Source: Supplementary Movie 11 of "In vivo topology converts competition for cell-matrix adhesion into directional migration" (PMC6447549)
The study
The authors use Xenopus laevis cephalic neural crest cells to ask how migrating cells integrate the secreted signals Sdf1 and Semaphorin 3A (Sema3A), looking at adhesion, cell shape, small GTPases and migration.

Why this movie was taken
It belongs to the tests of light-controlled Rac1 activation. CIBN-CaaX-GFP is a docking site at the cell membrane. CRY2-Tiam1-mCherry carries Tiam1, an activator of Rac1; light below 500 nm makes CRY2 bind CIBN, bringing Tiam1 to the membrane. All cells are under sustained photoillumination. Labelled columns, two cells in each: left, both constructs, on Fibronectin; middle, CIBN-CaaX-GFP only, on Fibronectin plus Sema3A; right, both constructs, on Fibronectin plus Sema3A. The matching figure gives Sema3A coated at 60 ng/mL. Images are greyscale, probably the GFP signal (not stated). 40X objective; frame interval, duration and scale are not known here, and no clock or scale bar is visible in the frames shown.

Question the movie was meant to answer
Under sustained illumination, how do cell shape, spread area and protrusions compare between the three conditions over time?

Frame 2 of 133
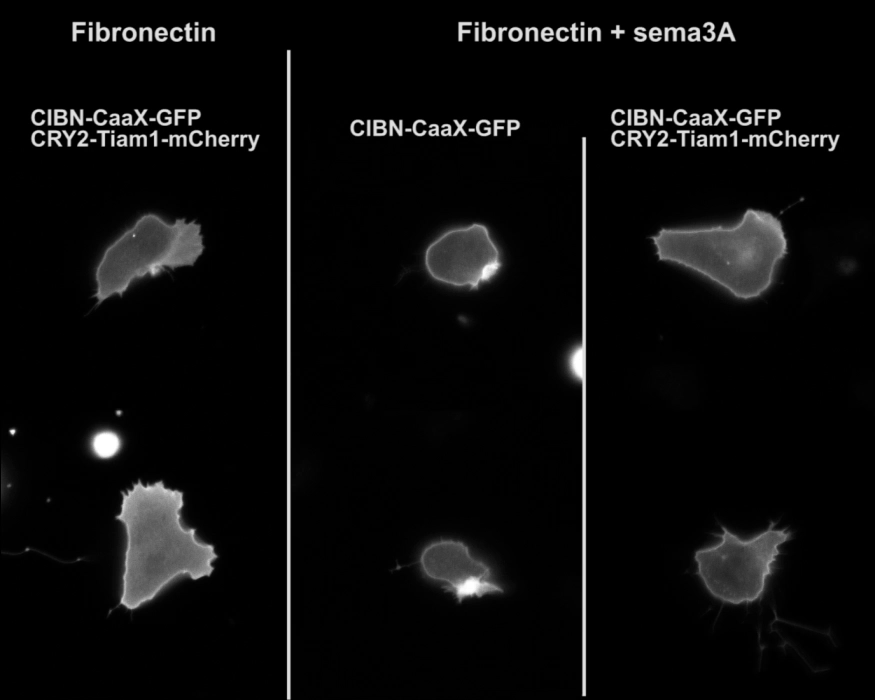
These are cephalic neural crest cells, which migrate by gripping fibronectin through integrins while Rac1 drives branched actin to push out flat lamellipodia. Sema3A, sensed by neuropilin/plexin receptors, lowers Rac1-GTP and collapses protrusions in Xenopus neural crest (PMC8714065), so cells on it tend to round up. The experiment asks whether bypassing the receptor, by using light to hold Tiam1 at the membrane and load Rac1 with GTP, is enough to restore spreading. The light is a 300 ms, 488 nm pulse before each image, one image per minute; in other cells CRY2-CIBN pairs form within 10 s and take about 5 min to part (PMC5309899), so recruitment should outlast each gap. CIBN-CaaX-GFP, probably the signal shown, reports cell outline, but not Rac1 activity itself.

The conditions already differ. On fibronectin, both Tiam1 cells are well spread; the lower one extends two broad, spiky-edged protrusions from a tapered body, with thin fibres at its narrow end that are probably retraction fibres. On Sema3A, the CIBN-only cells are small and rounded, each with its membrane gathered into one intense patch, probably a folded ruffle or bleb cluster rather than a spread lamellipodium. The Tiam1 cells on Sema3A are larger: the upper is broad and elongated, the lower more compact, with spikes and branched membrane threads nearby, perhaps left by retraction. Because even this first image follows a light pulse, there is no dark baseline, and the difference could be early rescue or cell-to-cell variation.

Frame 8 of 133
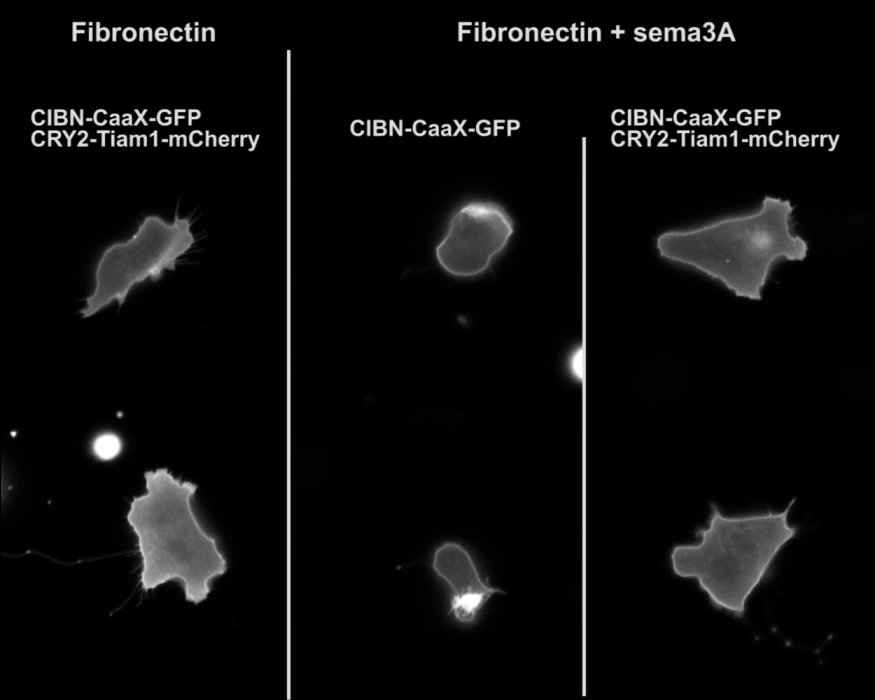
On Sema3A, the lower Tiam1 cell now converts protrusion into spread area, gaining more than half of its starting area in two minutes. It has grown from a compact body into a broad polygon, with a new blunt lobe and concave edges stretched between corners that are probably adhesion sites; its branched threads have thinned into beads, as abandoned membrane tethers do. The upper Tiam1 cell was already broad and gains only about a tenth, splitting its broad end into separate lobes, so protrusion is active at several sites. This fits membrane-held Tiam1 raising Rac1 activity, but strong spreading occurs in only one of two cells.

The CIBN-only cells keep moving membrane with little spreading. The upper one's bright patch travels around its edge while the body stays rounded and gains about a tenth in area, favouring a mobile ruffle or bleb that anchors poorly. The lower one narrows behind a persistent patch, now with a rounded, bleb-like outline, and gains nothing.

On fibronectin, the lower cell withdraws its tapered end, leaving fibres, and reshapes its protrusions; the upper narrows as its lamella draws back, leaving spikes that are probably retraction fibres. Extra Tiam1 therefore does not prevent local retraction.

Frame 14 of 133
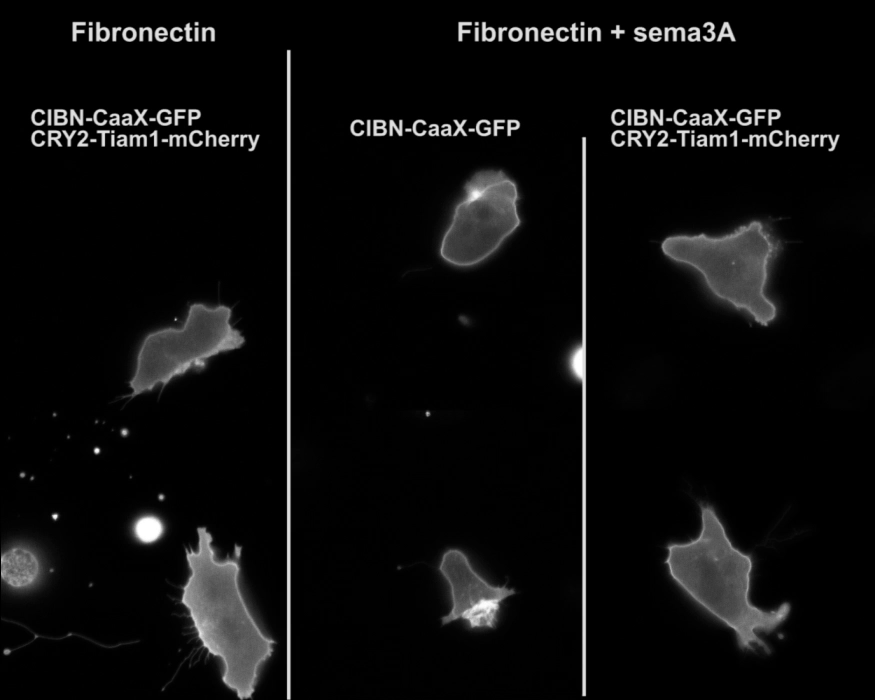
Tiam1 cells on Sema3A are now remodelling their attachments rather than steadily gaining area. The lower one first drew in a corner, leaving fine fibres, and became compact. It then lengthened between a tapering arm and a ruffled, lamella-like protrusion that swung round the opposite end, and so kept its area. The upper one withdrew lobes to a beaded edge with fibres while another lobe grew into an arm, for a net loss of about one seventh. Rac1 activation probably sustains protrusion, but local contraction and adhesion release still remove area.

The upper CIBN-only cell pushed out a broad ruffled sheet that then shrank, while its body lengthened and its area rose by about a fifth. The lower one fanned out behind its ruffled patch, with corners that may be anchored, and gained about a tenth. Cells on Sema3A can therefore protrude and gain some area without Tiam1, though both remain smaller than either Tiam1 cell.

On fibronectin, the lower cell narrows, its upper end drawn into prongs and its side into fibres, and its long tether appears to have separated. Both cells' jump is a field shift, since nearby debris moved equally.

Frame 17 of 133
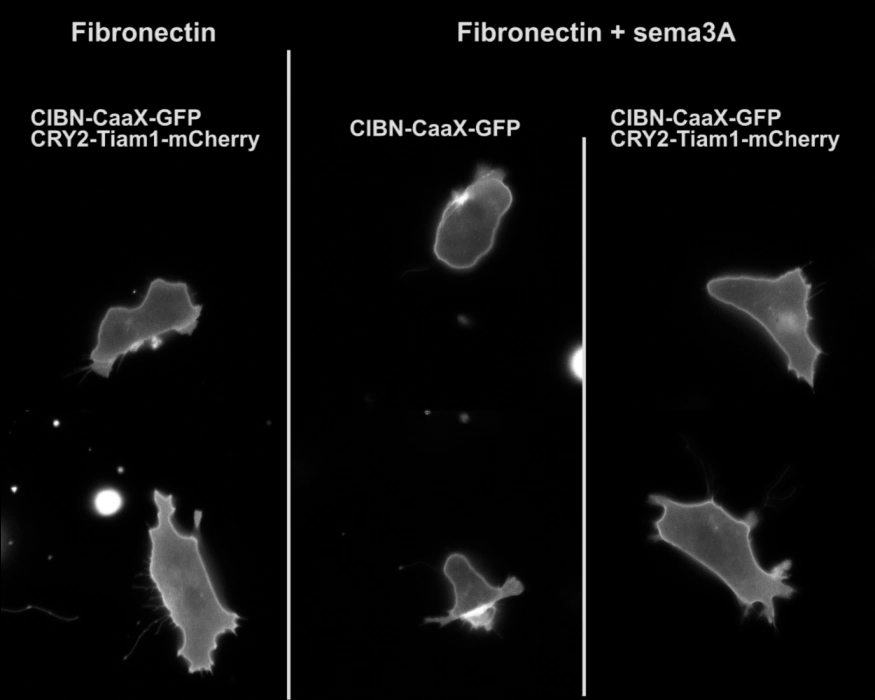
Tiam1 cells on Sema3A keep exchanging one protrusion for another. The lower cell withdraws its tapering arm, leaving a long retraction fibre, while the ruffled end opposite breaks up into several spiky lobes and small lobes sprout from its other corners; Rac1-driven actin probably builds these sites as tension clears the old one. The upper cell lengthens one arm while its beaded edge smooths into short spikes. Its bodily jump is probably a field shift, since its corners move almost together.

The CIBN-only cells diverge. The upper one loses more of its ruffled sheet and stays elongated, smooth-edged and weakly waisted. The lower one extends two arms, one ending in a paddle, on either side of a ruffled patch now compacted into a band, so at least some of its protrusions probably do anchor on Sema3A.

On fibronectin, the upper cell adds a small flat lamella where fibres had trailed, and the lower cell sharpens one side corner while its fine-tipped prongs persist. Prior retraction there evidently does not exclude renewed protrusion.

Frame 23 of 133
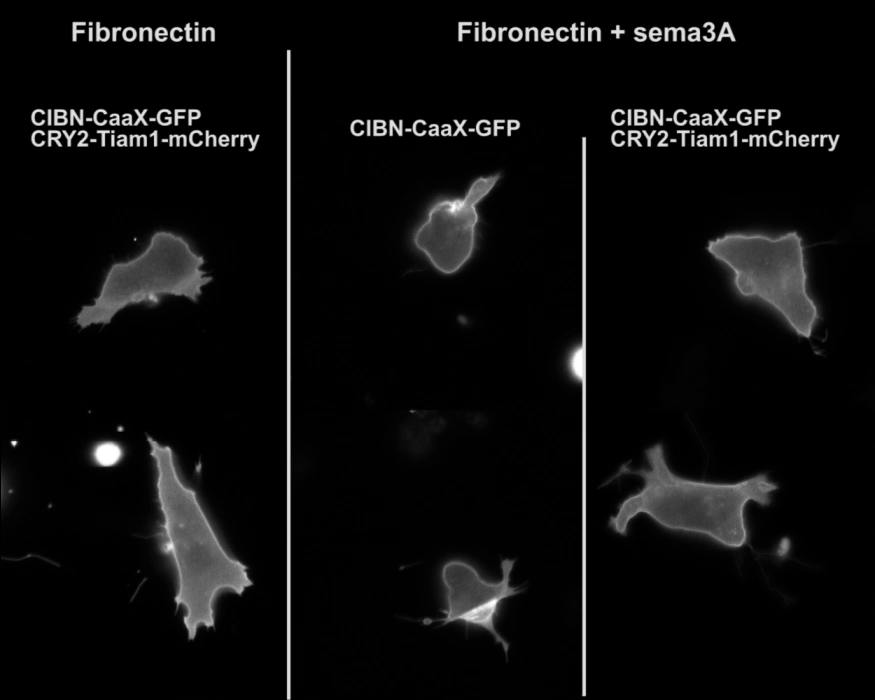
The lower Tiam1 cell on Sema3A reverses where it invests membrane. It pulls in its spiky, many-lobed end, leaving a bright membrane remnant and fine fibres, while the opposite end, which had only small lobes, forks into two arms and a side corner branches. Membrane-wide Tiam1 probably permits Rac1-driven protrusion almost anywhere, with local adhesion and contraction deciding which sites survive. The upper cell fills the concavity beside its arm, becoming a broader triangle with a rounded, bleb-like bulge.

On Sema3A, the upper CIBN-only cell shrinks by about a sixth and makes its narrow arm by retraction rather than protrusion: it tapers, then its body draws back to the bright patch while the tip of the taper stays where it was, probably still anchored. The lower CIBN-only cell does protrude, adding a third arm while another thins to a beaded thread. Their bodies stay small, so the contrast lies in broad spreading rather than in having processes at all.

On fibronectin, the lower cell polarises, widening its two-lobed end as its other end tapers and its side prong thins into an apparently detached remnant. The upper cell enlarges its new lamella. Their shared upward jump is a field shift.

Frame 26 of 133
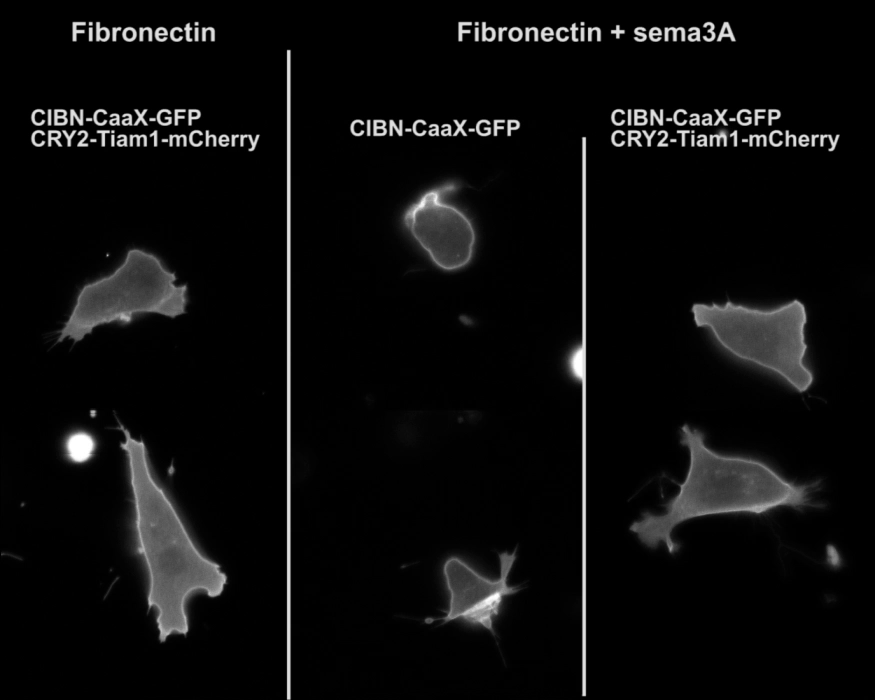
On Sema3A, the upper CIBN-only cell reels in its narrow arm. The arm is gone, leaving a faint fibre, a hazy tail and a bright crest of gathered membrane over a smooth oval body. The fibre still reaches the arm's old tip, so contraction probably drew the arm back from a small contact that held, without the support of a broader adhesion. The lower cell's downward arm has likewise collapsed to a thread, but its side arm persists and its patch remains a compact band.

The lower Tiam1 cell on Sema3A also loses attachments: one process shrinks to fibres and a broad corner is drawn in. Yet it flattens another arm into a wide, fan-like lamella and keeps a spiky opposite end, becoming three-cornered. Rac1-driven protrusion therefore probably compensates for adhesion loss. The upper Tiam1 cell absorbs its bulge, shortens its lower arm and broadens the opposite corner.

On fibronectin, the lower cell stays polarised while one leading lobe rounds and flank fibres clear. The upper cell's narrow end recedes, leaving several fibres, and its spiky flank consolidates. The bodily jumps there, and in both Tiam1 cells on Sema3A, look mostly like field shifts.

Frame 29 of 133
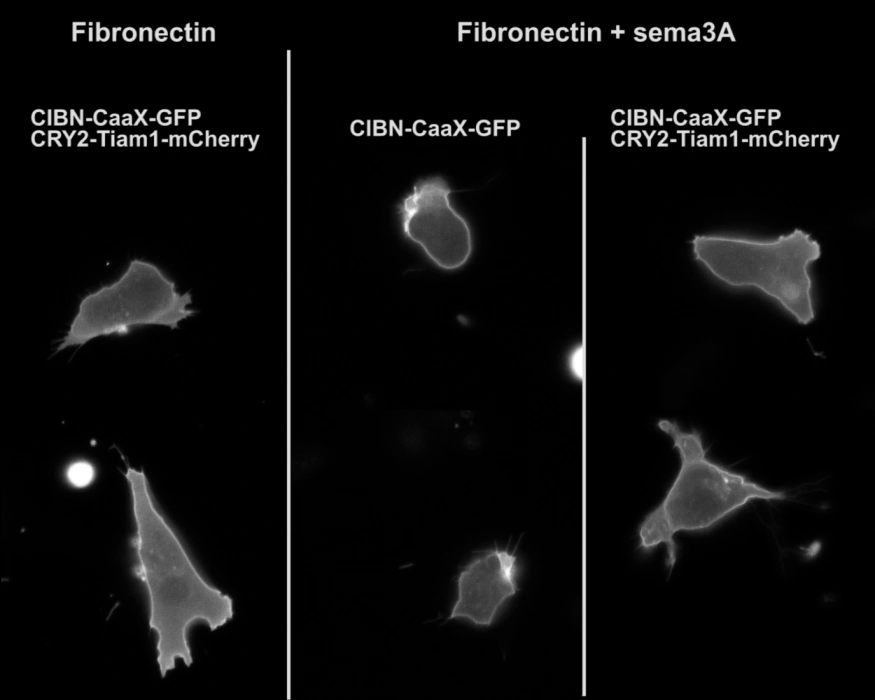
The lower Tiam1 cell on Sema3A now loses spread area. Its fan-like lamella contracts into a compact lobe, its spiky end thins to a taper with long fibres, and its body draws in between its arms. One arm lengthens, but its tip barely moves relative to nearby debris, so the body is probably pulling away from an anchored tip. Repeated light pulses therefore did not stabilise the new lamella, although Tiam1 recruitment itself is not shown. The upper Tiam1 cell drops its lower attachment, leaving a detached membrane remnant, while it ruffles out a lobed lamella at the opposite corner and gains about a tenth in area; its large bodily shift is mostly field movement.

On Sema3A, the lower CIBN-only cell retracts most of its side arm and becomes a compact polygon, its band replaced by a small, spiked patch where the arm had been. That arm's anchorage was thus temporary. The upper cell pushes a broad, rounded cap beyond its ruffled crest, still without spreading its body.

On fibronectin, both cells keep their shape; the lower deepens the cleft between its leading lobes.

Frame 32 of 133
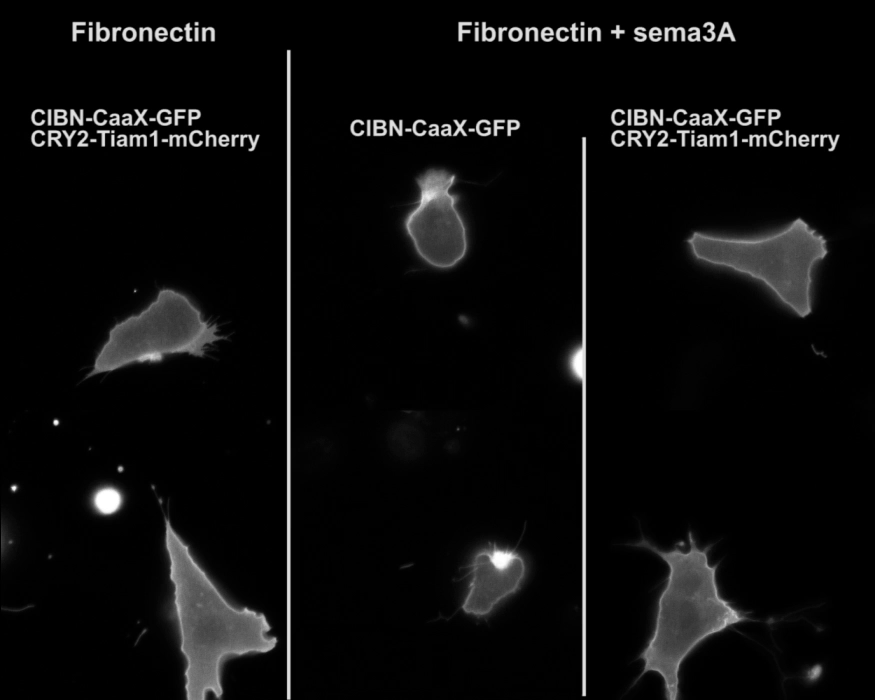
The lower Tiam1 cell on Sema3A redistributes its spread area rather than clearly regaining it. Its body fills out toward the upper arm, whose narrow lobe becomes a broad, spiky shoulder, while the tapering end at its side retracts and leaves long, branched fibres; visible area stays about level, with the lowest arm running out of view. Rac1-driven protrusion at anchored sites is probably pulling the body off its weakest attachment; most of its apparent displacement is field shift. The upper Tiam1 cell thins one side into an arm with a nearly stationary tip as its opposite corners flare into a jagged lamella.

The CIBN-only cells still protrude without broad spreading. In the upper one, the side crest clears and the cap becomes flat-topped above a pinched neck. Its jagged edge suggests actin-driven ruffling more than a simple bleb. The lower one gathers membrane into an intense notch between two rounded shoulders, with fibres along its flank.

On fibronectin, allowing for field shift, the lower cell's blunt rear retracts to a point while its side lobe advances, matching its polarity. The upper cell's lamella frays into spikes.

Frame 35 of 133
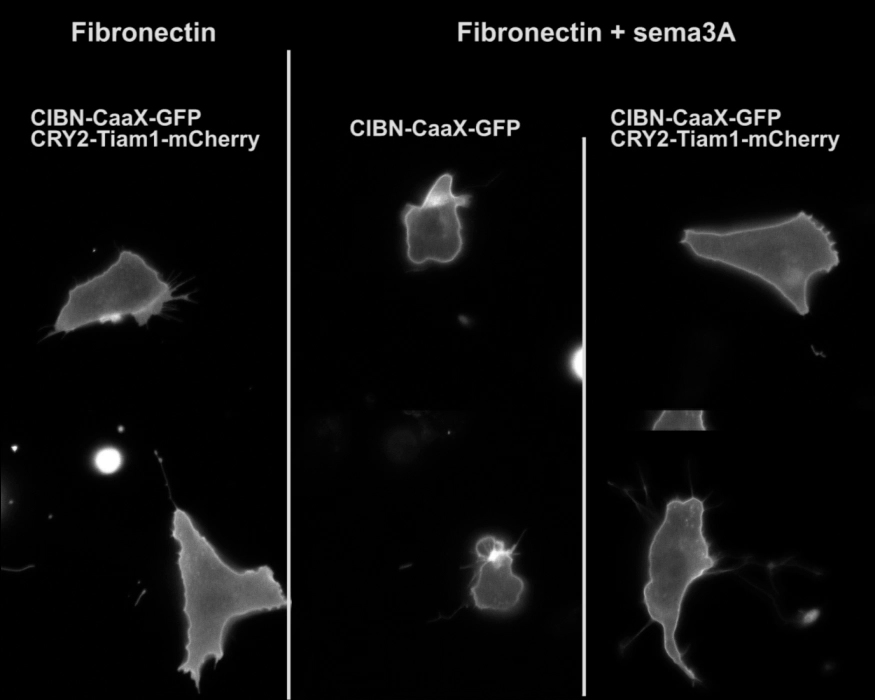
The two Tiam1 cells on Sema3A now diverge. The upper one gains spread area, filling its jagged corners into a broad convex lamella with a serrated edge, while its arm and lower corner stay nearly fixed. Rac1-driven actin is probably advancing the front against anchors that hold. The lower one loses area: its shoulder and side corner draw in, leaving branched fibres, and it becomes a narrow spindle with a curved tail, so membrane-held Tiam1 still does not guarantee stable adhesion. The strip above it is a stitching artefact.

On Sema3A, the upper CIBN-only cell narrows its flat-topped cap to a finger as its oval body becomes squarer and lobed. The lower one pushes a rounded, thin-walled bulge beyond its bright notch, probably a bleb, which pressure rather than Rac1 would drive.

On fibronectin, once field shifts are discounted, the lower cell pulls in its rear, leaving a beaded retraction fibre, and smooths and advances its side lobe, continuing its polarised movement. The upper cell mostly holds its shape.

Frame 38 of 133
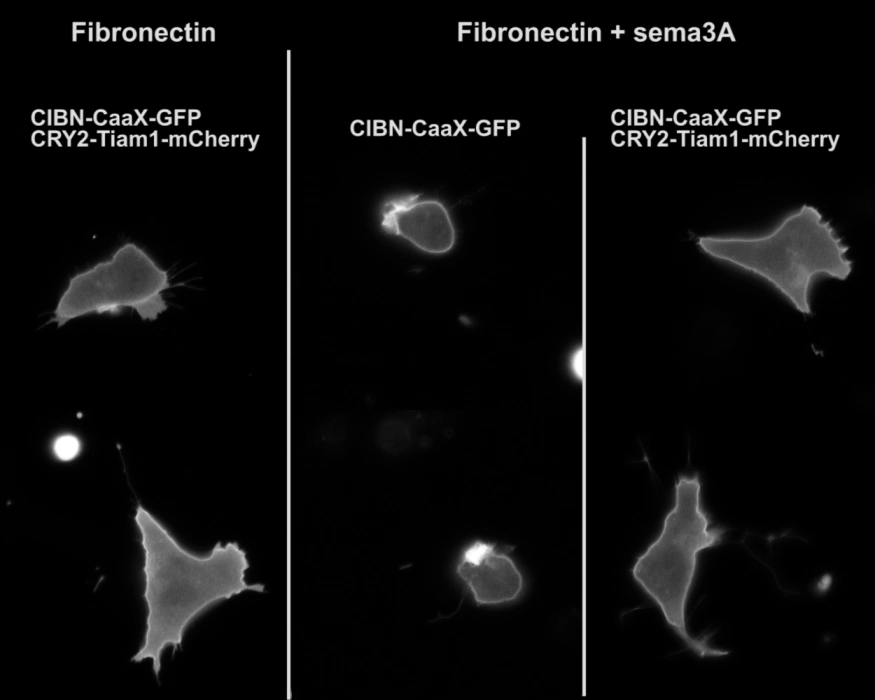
The upper Tiam1 cell on Sema3A now behaves like a migrating cell. Its serrated front advances at one corner, while the opposite arm, which had held, shortens and leaves fine fibres. Rac1-driven protrusion probably now coincides with release at the rear. The lower Tiam1 cell, allowing for field shift, thins its upper end to a neck but widens its middle into an angular corner and branches sideways from its tail tip. Contraction and protrusion thus still trade off within one cell.

Both CIBN-only cells lose their extensions. The upper cell's finger collapses and its area falls by about a sixth, leaving a smooth oval body with crumpled membrane at one side. The whole cell also shifts about a quarter of its diameter toward that side in one minute, in a field that stays still, so a poorly spread cell can still move. The lower cell's bulge disappears into its bright patch, consistent with bleb retraction. Neither gains spread area.

On fibronectin, the lower cell draws in its rear beneath its fibre as its side lobe broadens, with a thin process at one corner that the divider may previously have hidden. The upper cell modestly extends its small lamella.

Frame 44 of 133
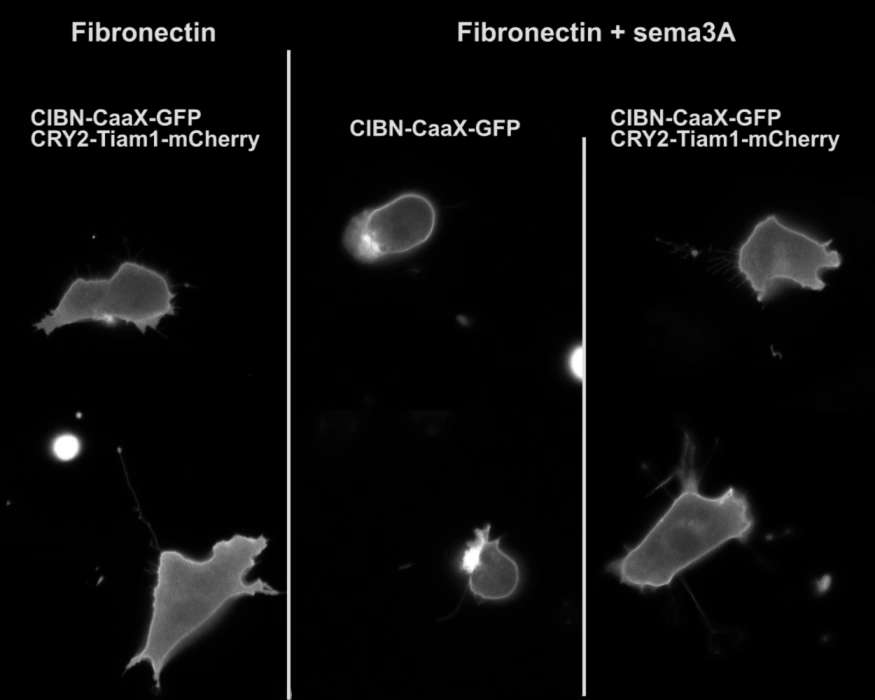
The upper Tiam1 cell on Sema3A completes a migratory step. With field shift removed, its front advances and splits into blunt lobes between two nearly stationary corners. Its long arm first thins but holds, then collapses abruptly, leaving a fan of fibres and a beaded remnant at the old tip. Tension from the advancing front and contraction probably broke that adhesion, costing about a quarter of its spread area. The lower Tiam1 cell re-orients its axis: its neck branches, then both neck and tail retract to fibres while its side corners broaden, making a wide oblong. Rac1-driven protrusion probably outpaces adhesion loss here.

On Sema3A, the CIBN-only cells remain small, but the upper one keeps travelling, by about a third of its diameter in two minutes, with its bright patch in front and its rear edge drawing in from the fibre left behind. It becomes briefly lobed, then smooth and oval with a hazy bulge around the patch, probably a bleb or loosely attached ruffle. It thus probably moves with little firm adhesion. The lower one rounds further while its patch sprouts short spikes.

On fibronectin, the lower cell moves without field shift, drawing in its rear corner, lengthening its beaded fibre and advancing its leading lobe. The upper one forms a waist and extends its tapered end.

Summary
Neural crest cells spread when Rac1-driven actin pushes membrane outward and integrin adhesions to fibronectin hold it, while contraction and adhesion release remove area. Sema3A lowers Rac1-GTP in these cells (PMC8714065); light-held Tiam1 should raise it. The movie holds 15 images, one per minute, each shown for about three frames; frames 2–44 span about 14 minutes and frames 46–133 replay them.

On fibronectin, Tiam1 cells stayed spread; the lower polarised from about frame 23 and advanced as its rear withdrew (frames 32–44). On Sema3A, CIBN-only cells stayed small and often rounded, with membrane gathered in an intense patch. They made sheets, arms and caps (frames 11–35), but most collapsed; the upper one nevertheless travelled about one cell diameter between frames 17 and 44. Tiam1 cells on Sema3A were larger from frame 2 and repeatedly replaced lost corners with new lamellae. The upper built a serrated front (frame 35), then lost its rear arm, ending about a quarter below its starting area. The lower gained over half its area by frame 8, narrowed to a spindle (frame 35), then re-spread (frame 44).

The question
The movie answers it for spread area and shape. In every image both Tiam1 cells on Sema3A were larger than either contemporaneous CIBN-only cell, by about 1.8-fold on average (1.6–2.1). Their mean area matched that of Tiam1 cells on fibronectin, whose two cells differed by half again. Their outlines were more angular and their area less steady: the upper cell ended lower and the lower cell higher. CIBN-only cells did protrude, and the upper one briefly gained about a third in area (frame 14), so the deficit lies in keeping broad, anchored area.

Rescue is supported, not proven: there are two cells per condition, and a difference existed at frame 2. CIBN-only cells on fibronectin and dark Tiam1 cells are absent. In companion Supplementary Movie 10, however, one Tiam1 cell on Sema3A lost roughly 40% of its area in the dark and re-spread in light; a second responded more weakly. Neither Rac1 activity nor adhesion is reported.

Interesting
1. CIBN-only cells keep one dominant membrane patch, which moves around the edge (frames 2, 17, 26, 44), and the upper cell follows its patch (frames 35–44). Sema3A may spare a polarised site that moves the cell with little adhesion, perhaps by blebbing. The patch and movement are clear, the cause is not: ruffle, bleb or folded membrane. A smaller bright spot appears in one fibronectin cell. Image F-actin, myosin and paxillin, and inhibit Arp2/3 or myosin separately.

2. Tiam1 cells still retract locally and polarise under pulses each minute (frames 26–44). Adhesion or RhoA-driven contraction may choose which sites survive. I am moderately confident, though recruitment could be uneven. Image CRY2-Tiam1-mCherry with Rac1 and RhoA biosensors, and compare whole-cell with local illumination.

3. Retracting Tiam1 cells leave long, branched or beaded fibres on both substrates (frames 35, 44), whereas CIBN-only cells seem to leave fewer. Stronger anchorage, or simply larger arms, could explain this; beads might resemble migrasomes. Confidence is low. Count fibres per retraction length and label integrin and tetraspanin-4.

